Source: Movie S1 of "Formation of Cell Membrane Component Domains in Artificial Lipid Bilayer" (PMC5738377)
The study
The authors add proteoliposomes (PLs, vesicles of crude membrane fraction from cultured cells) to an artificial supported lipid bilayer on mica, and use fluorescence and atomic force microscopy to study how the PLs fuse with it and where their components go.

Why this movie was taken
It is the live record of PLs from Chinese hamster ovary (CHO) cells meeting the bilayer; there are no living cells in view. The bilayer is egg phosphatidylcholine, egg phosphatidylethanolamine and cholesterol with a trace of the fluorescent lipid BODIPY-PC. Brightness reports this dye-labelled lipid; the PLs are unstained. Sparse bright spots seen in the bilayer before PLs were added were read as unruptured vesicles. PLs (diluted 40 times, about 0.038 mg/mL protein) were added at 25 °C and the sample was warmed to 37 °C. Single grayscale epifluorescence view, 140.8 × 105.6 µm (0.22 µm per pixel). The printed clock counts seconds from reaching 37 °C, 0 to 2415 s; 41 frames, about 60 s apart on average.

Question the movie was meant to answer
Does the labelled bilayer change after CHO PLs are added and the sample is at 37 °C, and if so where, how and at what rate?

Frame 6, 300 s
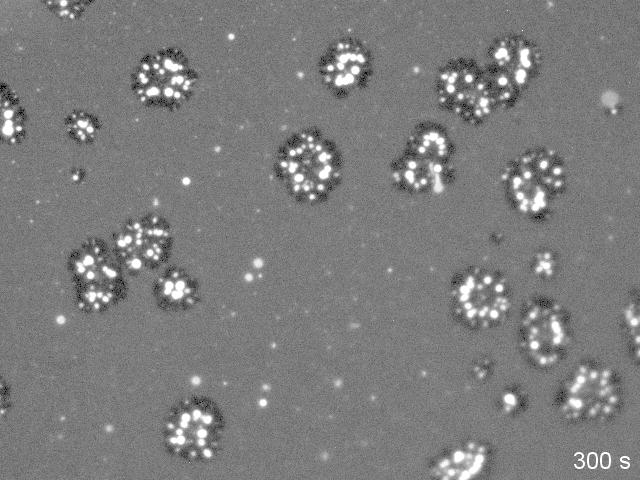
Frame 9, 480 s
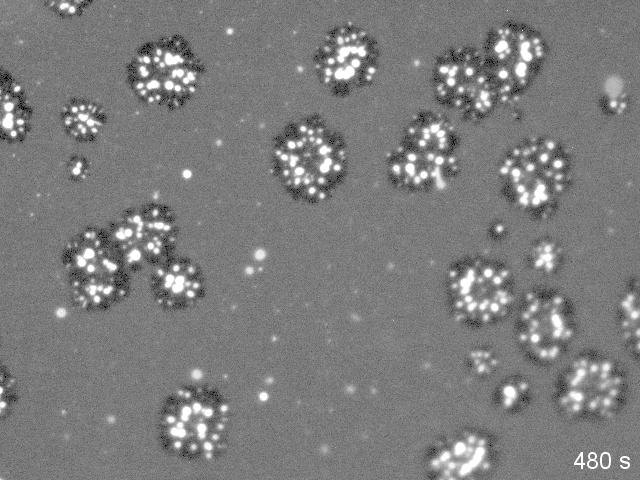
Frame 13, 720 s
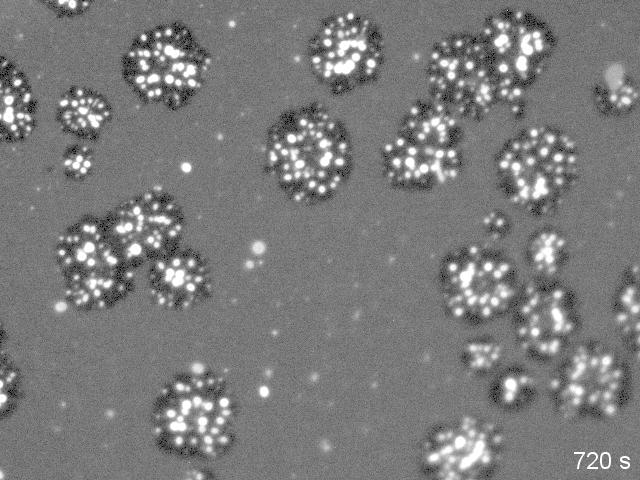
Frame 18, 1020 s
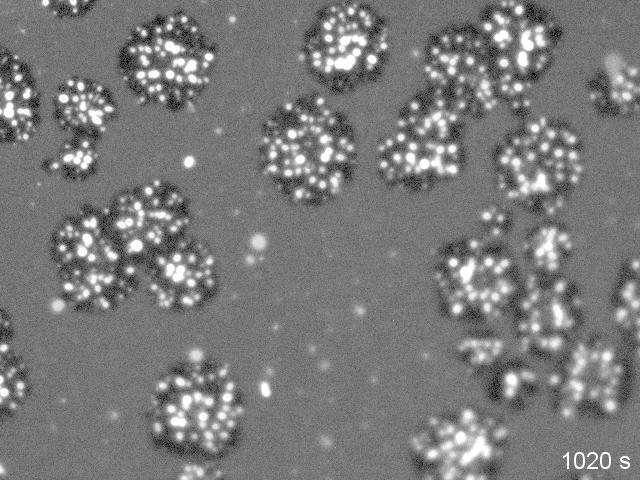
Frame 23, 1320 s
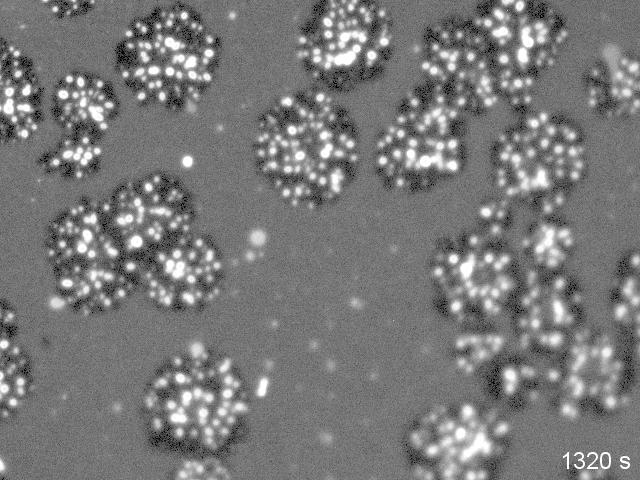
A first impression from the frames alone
Dye depletion comes before punctum formation, with a lag that differs between sites. Frames: a faint dark spot appears at about frame 5, holds a bright punctum by frames 7-9 and gains neighbouring puncta by frames 12-13. The late left-edge spot stays dark for many minutes before puncta are evident at frames 37-38. Inference: insertion or opening happens first, and labelled membrane buckles only after enough has accumulated; the lag is longer late, when fronts are slow. This order argues against puncta being docked labelled vesicles that trigger a patch.

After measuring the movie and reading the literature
Membrane patches darken before bright blebs appear
At three of the four sites born during one movie of cell-membrane vesicles fusing with a dye-labelled artificial membrane, the spot lost dye before a bright bleb could be seen there; the waiting time seemed to differ between sites, but blurred focus and the small number leave that uncertain.

What could not be tested comes first. Nothing in this movie identifies the dark material, shows membrane buckling or reveals what triggers a bleb. One test the claim needs, a common critical patch size, came out against it.

A proteoliposome that fuses with a labelled bilayer adds unlabelled membrane, so the site should darken and displaced labelled membrane must go elsewhere. The first reader said darkening comes first and bright puncta follow after a variable delay. Seven young sites could be examined. Four were born in view, and dark came before a detectable punctum at three of them. The fourth, beside an older bright spot, made both within 60 s, so its order is unresolved. Of three sites already present at the start, one was dark only, one had both features, and one looked bright first.

At the four dark-first sites the summed signal falls below zero before the punctum, far beyond the scatter of intact bilayer, so dye really left. The reader's right-hand spot waits 60-180 s. A sharply focused spot on the left waits about 120 s. The spot already dark at the start waits at least 180 s. The late left-edge spot waits at least 180 s strictly and probably 480-540 s, with its punctum above background by 1860-1920 s, several minutes before the refocus that the reader took as onset.

Defocus is the main rival for the lag. A synthetic punctum as strong as the first one at the sharp site would have stood out at the late spot for its first three minutes at the local vesicle blur; afterwards the margin is small, and with heavier blur it could be missed. Faint residuals at the late spot from frame 24 exceed intact bilayer. A real difference in lag is therefore likely, not established.

Other results weaken the proposed mechanism. Dye deficit at onset varies four- to five-fold. At two sites the puncta later hold more signal than was lost locally, so local accumulation alone cannot feed them. The link between slow late fronts and long lag rests on one site.

The paper already states that dark domains appeared and that blebs 'then gradually appeared' as labelled bilayer was squeezed out. It gives no single-site timing, and Fig. 2 shows no birth. Its statement that domain number stayed constant conflicts with the four births. The nearest other opened paper shows protrusions growing after DNA-pore insertion, without such timing in the passages read. Both other movies are simulations. What remains new is a small, uncertain timing refinement.

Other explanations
1. DEFOCUS HIDES EARLY PUNCTA and lags are equal: 30% for the lag difference, about 10% for the order.
   - For: D is sharpest and shortest, L most blurred and longest. Refitting f38 to f37 near L needs 1.75 px extra blur, gain 0.87. Injected puncta of 600 counts (0.25 µm²) are lost at L, and 1,200 counts at sigma 3.5 px give only 7-14. L residuals at f24-27 exceed the intact control.
   - Against: at the compact-vesicle width near L (2.0-2.7 px) 1,200 counts, D's onset strength, give 13-28 against 6-7 seen at f20-23; at f24-27 the margin is small, 14-24 against 10-14. A punctum growing like D's would have been seen. C is slower than D without L's level of blur.

2. DOCKED LABELLED VESICLE TRIGGERS THE PATCH: about 5% for A, C, D and L; open for E and G, which had a bright spot first or alongside. The added proteoliposomes are unlabelled.

3. GROWING DEPRESSION DOMAIN OR HOLE rather than insertion at that moment: 20%. Fig. 4a-e shows depressed domains and low, protein-poor margins round the fused patch. Fluorescence alone cannot separate these.

4. NOISE, BLEACHING OR DISPLAY SCALING: under 2%. Depths reach -29 to -59 against a control limit of -7; the f38 refocus and contrast step comes after all onsets.

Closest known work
PMC5738377 (source, opened) is the nearest: same movie, same order, same squeezing-out explanation. What is left as new is only the single-site timing and its apparent spread, plus the late births.

PMC5906680 (opened at keyword passages): cholesterol-anchored DNA pores make protrusions on a supported membrane increase in size and number over time. Same: membrane insertion followed by protrusions. Different: no dark domain, and no lag from local dye loss to first protrusion in the passages read.

PMC13217610 (opened by keyword, no match; search opening read): supported membranes reshaping into tubular networks; no timing evidence obtained.

PMC10598287 and PMC8028312 (not opened, search openings only): low insertion threshold for budding of liposomes, and simulated budding at a critical cluster size. Leads, not tests.

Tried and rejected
- My own first wording, '4 of 4 clean sites', was circular, since a site counted as clean because it was dark first. Replaced by 3 of 4 in-movie births and 4 of 7 young sites.
- L's lag of about 540 s as a firm value: narrowed to at least 180 s strictly, because residuals at f24-27 exceed the intact control (a check against).
- Fixed critical dark area: not supported (deficit spread four- to five-fold). Fixed lag: disfavoured, not excluded.
- Local dye loss as the sole source of the puncta: rejected for C and D, where net signal turns strongly positive.
- Controls in checks fell partly in patches and were replaced by a check. The injection test in a check had a poor threshold and was replaced in a check.
- Deficits across f37/f38 are not comparable (L 3.9 to 8.5 at the refocus and contrast change).
- Edge-entering sites were not timed. Checks ended in script errors; missing B, E and G values come from a check.

